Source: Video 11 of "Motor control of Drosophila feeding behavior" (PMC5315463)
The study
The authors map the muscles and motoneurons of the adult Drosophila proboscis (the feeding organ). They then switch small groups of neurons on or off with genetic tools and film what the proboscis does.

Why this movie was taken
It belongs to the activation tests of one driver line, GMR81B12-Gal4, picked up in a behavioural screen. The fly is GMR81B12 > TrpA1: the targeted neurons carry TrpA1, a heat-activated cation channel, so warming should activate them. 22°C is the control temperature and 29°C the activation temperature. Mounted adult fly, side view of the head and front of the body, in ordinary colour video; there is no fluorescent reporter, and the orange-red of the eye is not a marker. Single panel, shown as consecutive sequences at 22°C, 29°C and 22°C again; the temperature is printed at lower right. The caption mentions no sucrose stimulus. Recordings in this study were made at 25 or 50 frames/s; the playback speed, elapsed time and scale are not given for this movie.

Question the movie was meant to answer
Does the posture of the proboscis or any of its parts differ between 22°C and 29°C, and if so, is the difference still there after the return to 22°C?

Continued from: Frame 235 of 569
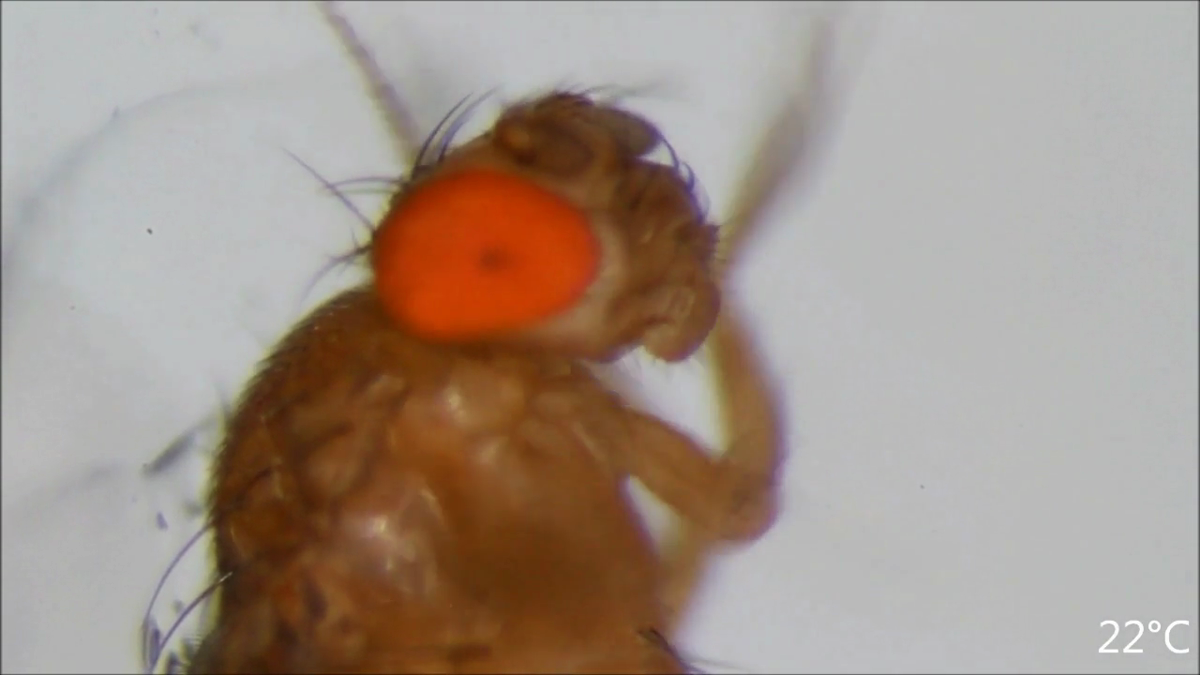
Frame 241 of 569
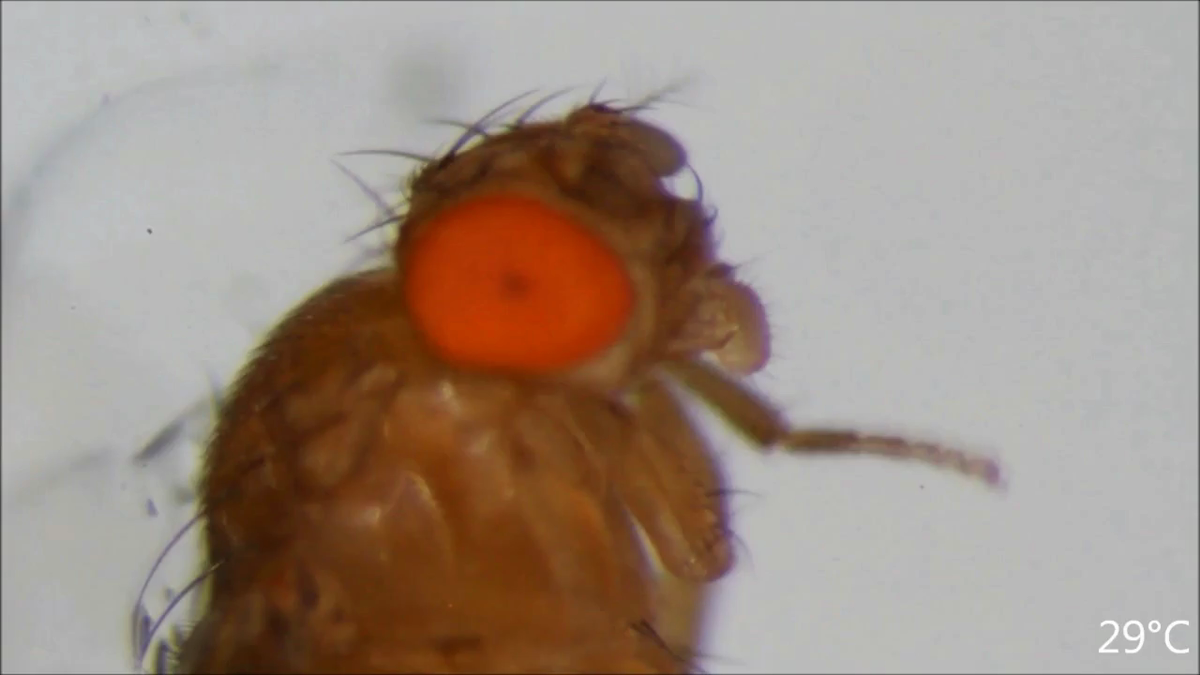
The fly is now at 29°C, where TrpA1 should depolarise the GMR81B12 neurons, and its mouthparts no longer sit as they did at baseline. The labellum, formerly tucked down against the lower face, stands farther forward and higher relative to the eye, by roughly a fifth of the eye's length, as a rounder, paler lobe. The crease on its inner side, closed under the face at 22°C, is now exposed as a notch between the lobe and the mouthpart behind it. The head's tilt lies within the range already seen at 22°C, so head angle does not account for the offset.

This looks mainly like labellar extension, perhaps with slight unfolding of the haustellum, driven directly or through downstream motoneurons. No long shaft is exposed, so it is not full extension of the proboscis. The change coincides with a cut, so its onset is unseen, and one frame cannot show that it persists.

The thin segmented structure projecting below the labellum is a foreleg's tibia end and tarsus, not the proboscis. Before the cut, at 22°C, a foreleg flexed and then opened widely, and a limb crossed the eye, while the mouthparts stayed folded.

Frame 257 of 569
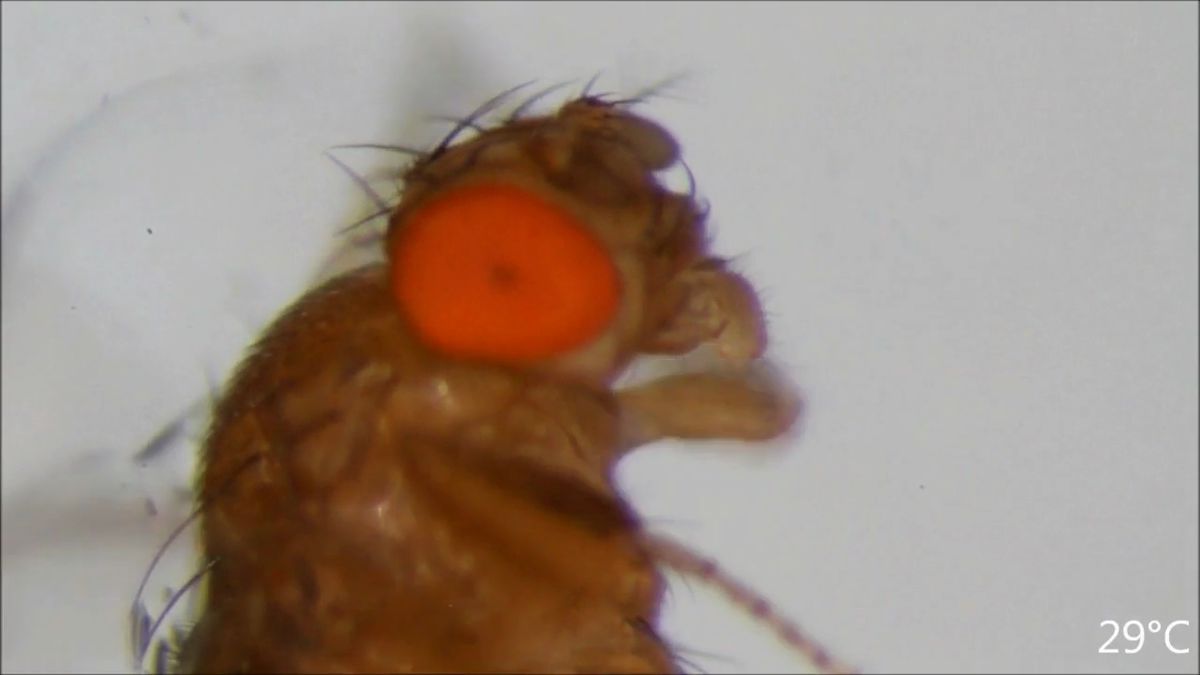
The fly holds its mouthparts in the offset posture throughout this stretch at 29°C, which makes a momentary movement caught at the cut less likely. The labellum stays forward of the lower face as a pale lobe, with the notch behind it, and moves with the eye when the head shifts slightly back at the end. It neither extends farther nor folds away, and no long shaft appears.

The forelegs keep cycling: a coxa lifts under the labellum, a tarsus sweeps out in front, the leg drops, and the coxa rises again. The labellum keeps its position whether the coxa is high or low, so a leg pushing it is an unlikely cause. Another leg, probably a midleg, comes to lie across the thorax.

A steady hold suits TrpA1, which can depolarise neurons for as long as warmth lasts, probably giving tonic muscle contraction rather than repeated extension. A changed resting posture remains possible; the return to 22°C will test this.

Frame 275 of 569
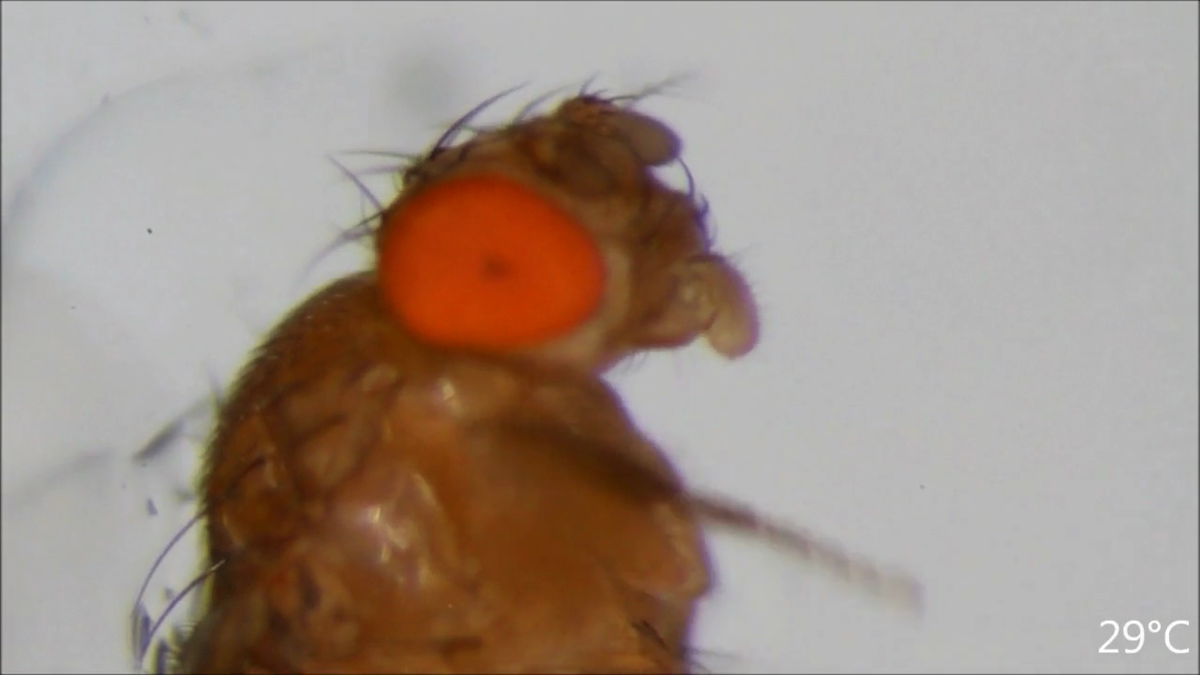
The fly keeps its mouthparts in the forward posture at 29°C even after its forelegs drop clear of the head, which argues more strongly against a leg propping up the labellum. The coxa beneath the labellum falls toward the thorax, the forelegs move off, and then the space under the mouthparts is empty. The pale labellar lobe still projects beyond the lower face, so the muscles or elastic joints of the proboscis itself must be supporting it.

The hold is not rigid. Just as the raised foreleg swings down, the lobe drops abruptly and draws back a little relative to the eye, by less than a tenth of the eye's length, and by the end it is already rising again. The leg may have caught and bent it, with sustained muscle tone or joint elasticity restoring it; a short lapse in muscle drive is possible. The lobe never refolds.

The leg lying across the thorax finally swings upward, after another has stood behind the head. Leg activity therefore continues, as at 22°C, and is unlikely to be specific to warming.

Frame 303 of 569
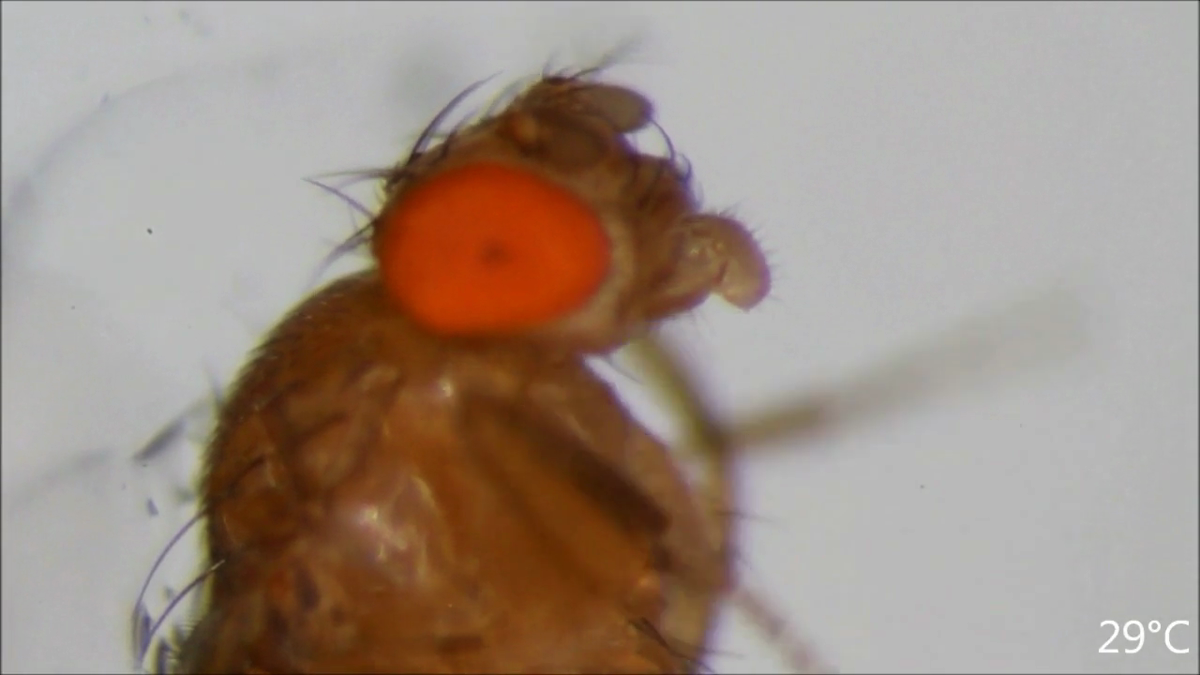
The fly pitches its head back while its proboscis keeps the offset posture at 29°C. At first the labellar lobe finishes its return to the forward position, relative to the eye; after that it holds still against the head. The antennae move up and back as the labellum rises, as expected if the whole head rotates, so the later movement probably comes from the neck rather than from further feeding-muscle drive. The lobe still hangs from the paler mouthpart behind it with the same notch, and no additional shaft emerges.

The head tips in two steps, first while a leg sweeps rapidly below it, then as a foreleg rises beneath the chin. Neck extensors could act alone, though leg effort or contact may contribute to the second step. The labellum stays clear of the limbs, so its posture is self-supported, and its recovery shows that something keeps restoring it. Continued activation of GMR81B12 neurons could do that, but neither muscle identity nor temperature dependence is settled before cooling.

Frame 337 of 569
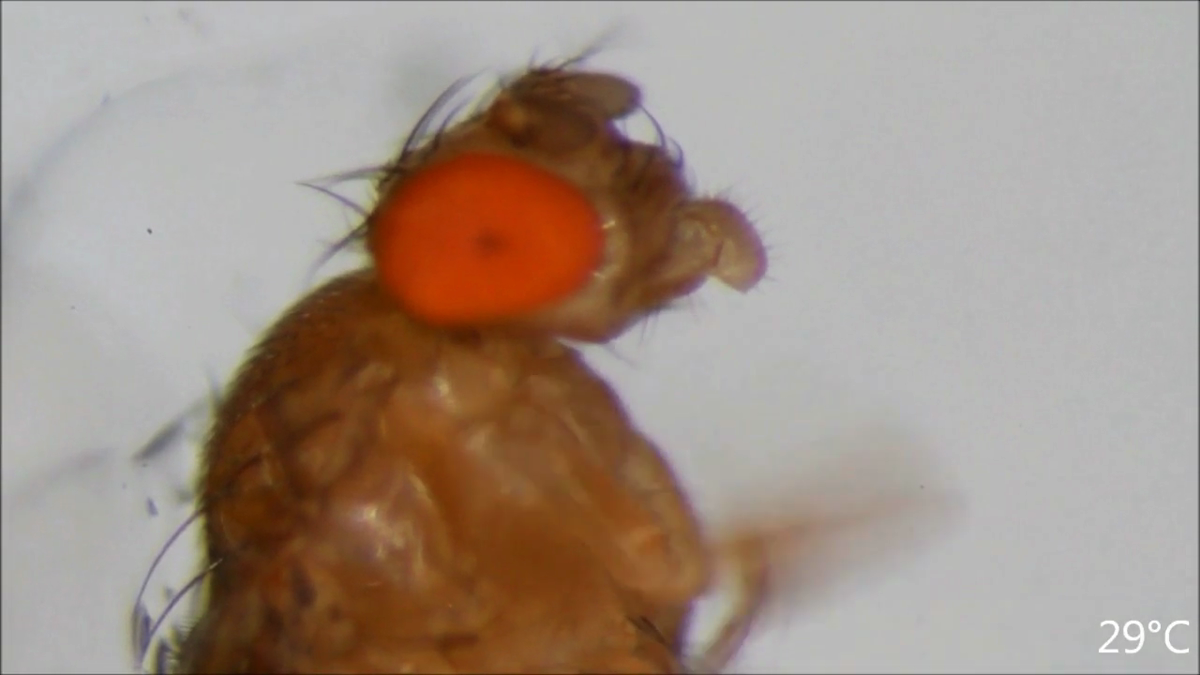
The fly keeps its head pitched back after the foreleg beneath the chin drops away, so a leg is not propping the head there. Neck muscle tone, or a stable resting angle of the neck, probably holds it, which makes the leg contribution suggested in the last note less necessary. The small further backward tilt carries antennae, eye and labellum together.

At 29°C the mouthparts stay in the same offset posture: the labellar lobe still hangs forward with its notch behind it, with no clear spreading of its pads, no further unfolding and no retraction. The legs meanwhile sweep fast and low in front of the thorax, one repeatedly crossing its side and another briefly rising behind the head. A steady labellum beside such phasic leg movement fits sustained drive from GMR81B12 neurons, possibly to one proboscis muscle group rather than the whole extension program. A passive posture would look equally steady, so cooling remains the decisive test.

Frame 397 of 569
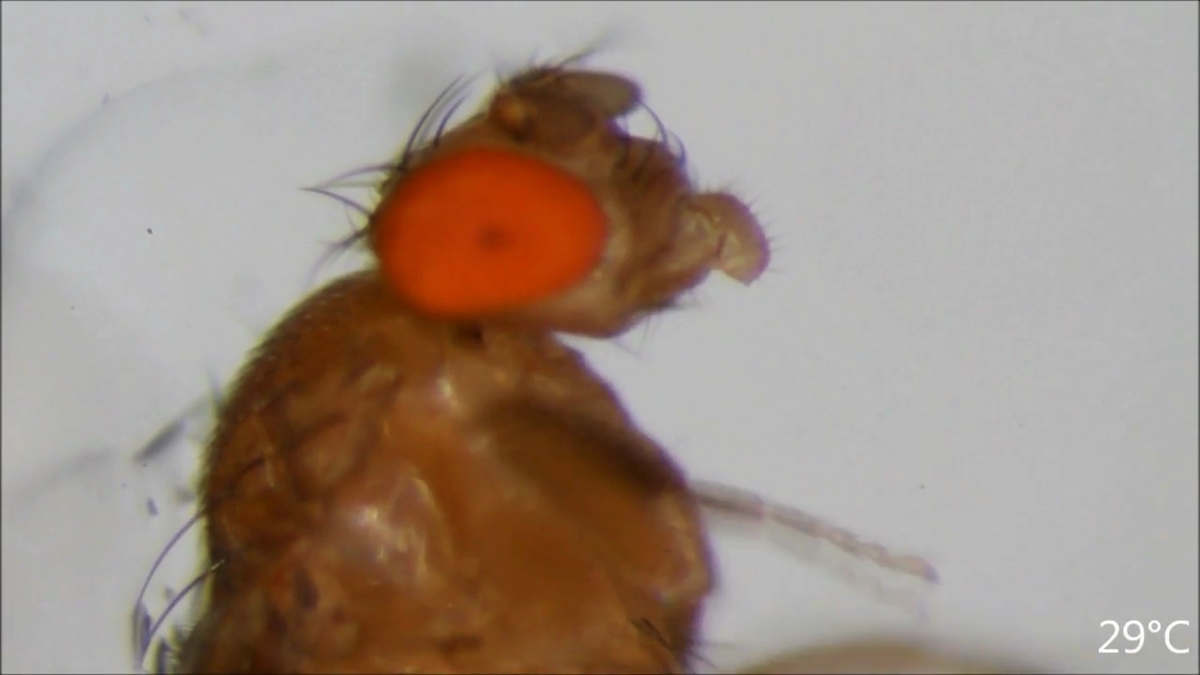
The fly keeps its proboscis in the same offset posture at 29°C while its legs go on cycling, so the hold now outlasts many leg strokes. A dark leg segment, probably a midleg tibia, swings back across the thorax with its tarsus pointing forward and reaches out beneath the chin more than once. Several times it goes higher: it lies across the cheek and the base of the mouthparts, sweeps over the front of the eye, and drops again. A gap briefly opens along the front of the thorax, probably as the base of a foreleg lifts away, so coxal muscles seem to join in. Repeated strokes over the face could be grooming or an attempt to push something away; contact is not certain.

The head stays tilted back whether a leg is under the chin or not, which supports neck tone or a stable neck angle. A very slight further shift carries eye and labellum together. The labellar lobe barely moves even when the tibia crosses its base, and shows no rhythm matching the legs, no spreading and no sign of fatigue or folding. This fits sustained drive from GMR81B12 neurons to a limited muscle group, but a passive posture remains possible until cooling.

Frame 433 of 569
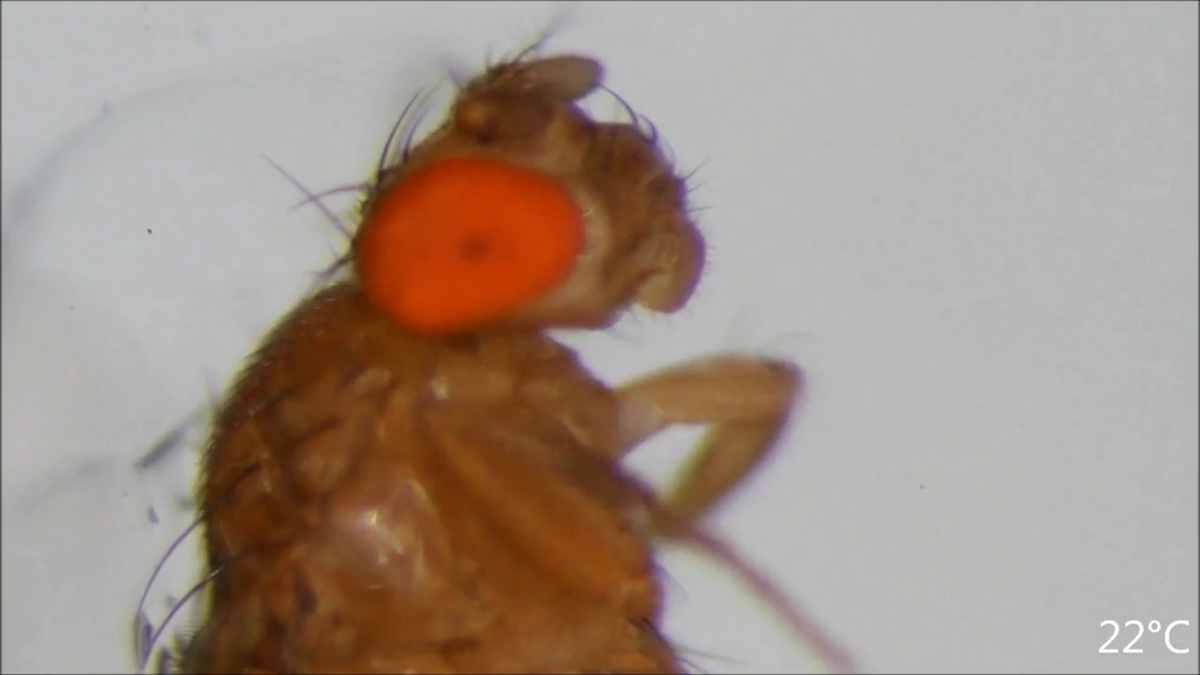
The fly has refolded its mouthparts at 22°C, as expected if TrpA1 channels close and drive from the GMR81B12 neurons falls. The labellum again sits against the lower face, and the pale stretch behind it that showed at 29°C is hidden. The head is tipped back slightly farther than before, which should have raised the labellum, so head angle cannot explain the refolding. This weakens the passive-posture explanation left open earlier. Elastic recoil or retractor muscles could close the organ, but the cut hides the time course, and a direct effect of heat would need a control fly without TrpA1.

Before the cut, still at 29°C, the labellum was briefly pushed or pulled down just after a dark tibia lay across the mouthparts. It stayed unfolded, then came most of the way back, resting a little lower than before. Leg contact probably bent it, with sustained muscle tone or joint elasticity restoring it, although a brief muscle movement is possible. Later strokes over the face and eye left it in place. Leg movement continues at both temperatures.

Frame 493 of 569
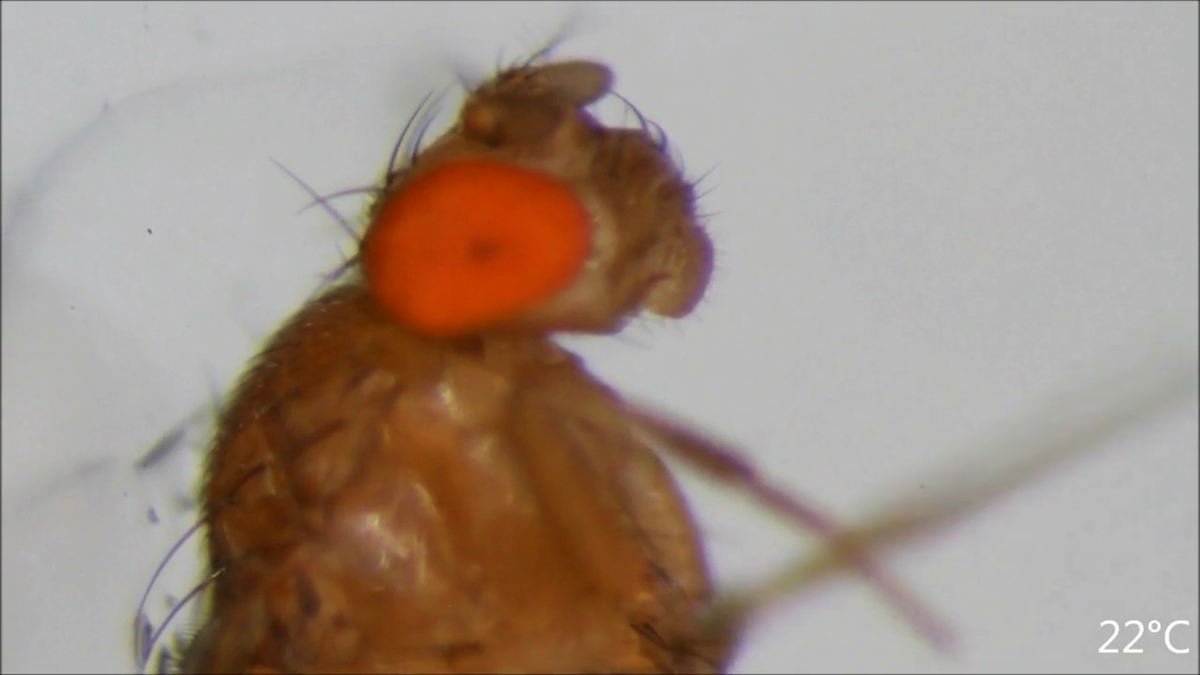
The fly keeps its proboscis folded throughout this stretch at 22°C, so the refolding is a maintained state and not a momentary position at the cut. The labellum stays tucked against the lower face and moves only with the eye. With TrpA1 drive probably gone, elastic joints or retractor tone can hold it there. This repeats the first 22°C posture, so the displacement at 29°C was reversible in this fly.

The legs alternate quick swings with holds. A foreleg opens until its knee lies beside the labellum and its tip reaches far forward, and stays there without evoking extension; it then folds, with the femur closed back on a raised coxa, and after another hold the coxa swings down against the thorax. Coxa, femur, tibia and tarsus are all visible in series, so coxal muscles contribute much of this swing. A dark tibia and tarsus, probably of a midleg, move forward beneath the head and settle there, while the mouthparts stay still. No limb crosses the eye in this stretch.

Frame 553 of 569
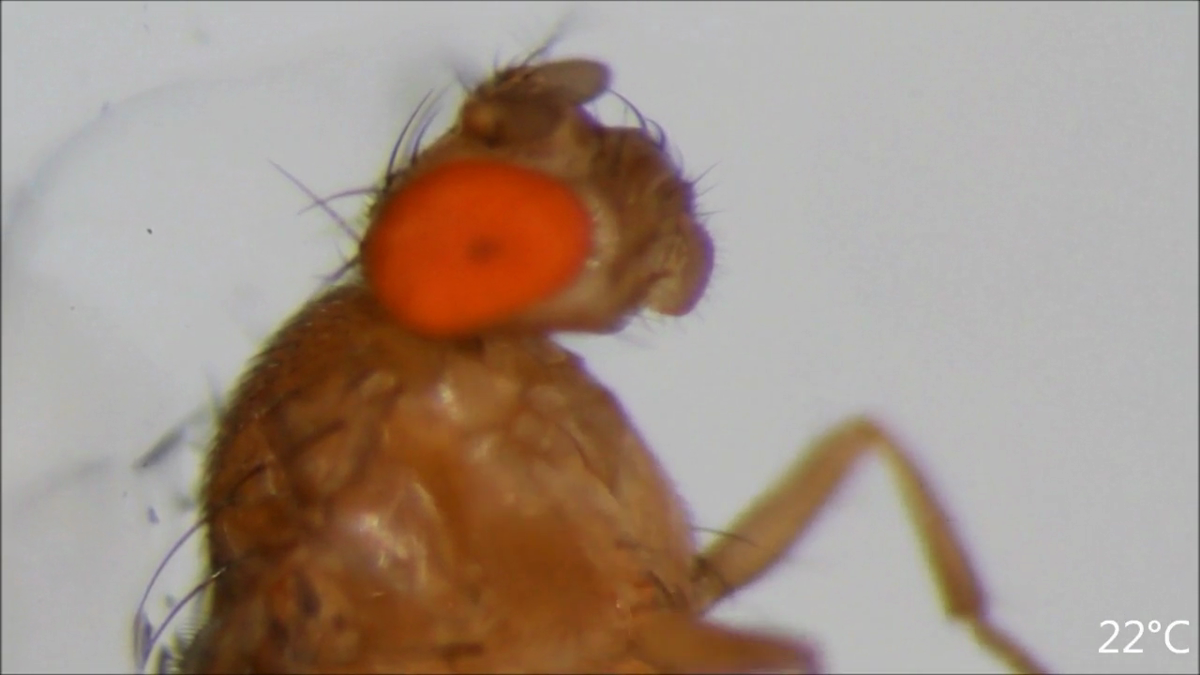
The fly keeps its labellum tucked against the lower face to nearly the end of the second 22°C period, so the refolding looks stable. The head also stays still, even as a fast leg passes beneath the chin with its tip reaching far forward. The backward head tilt that developed at 29°C has outlasted cooling while the mouthparts refolded. Head pitch therefore does not track temperature here, and it was probably a separate neck adjustment.

The dark tibia and tarsus beneath the head hold nearly steady, then drop away as a foreleg coxa swings off the thorax. A foreleg then holds its femur raised, knee bent and tibia down while another leg crosses its base, so leg motor output includes postural holds as well as fast strokes.

In this fly, warmth coincided with a small, sustained, reversible mouthpart displacement. Its limited form fits motoneuron 6, the labellar extensor's neuron, which other work finds in the GMR81B12 line (PMC7316511). This movie itself shows neither the neuron nor the muscle, and lacks a heat-only control.

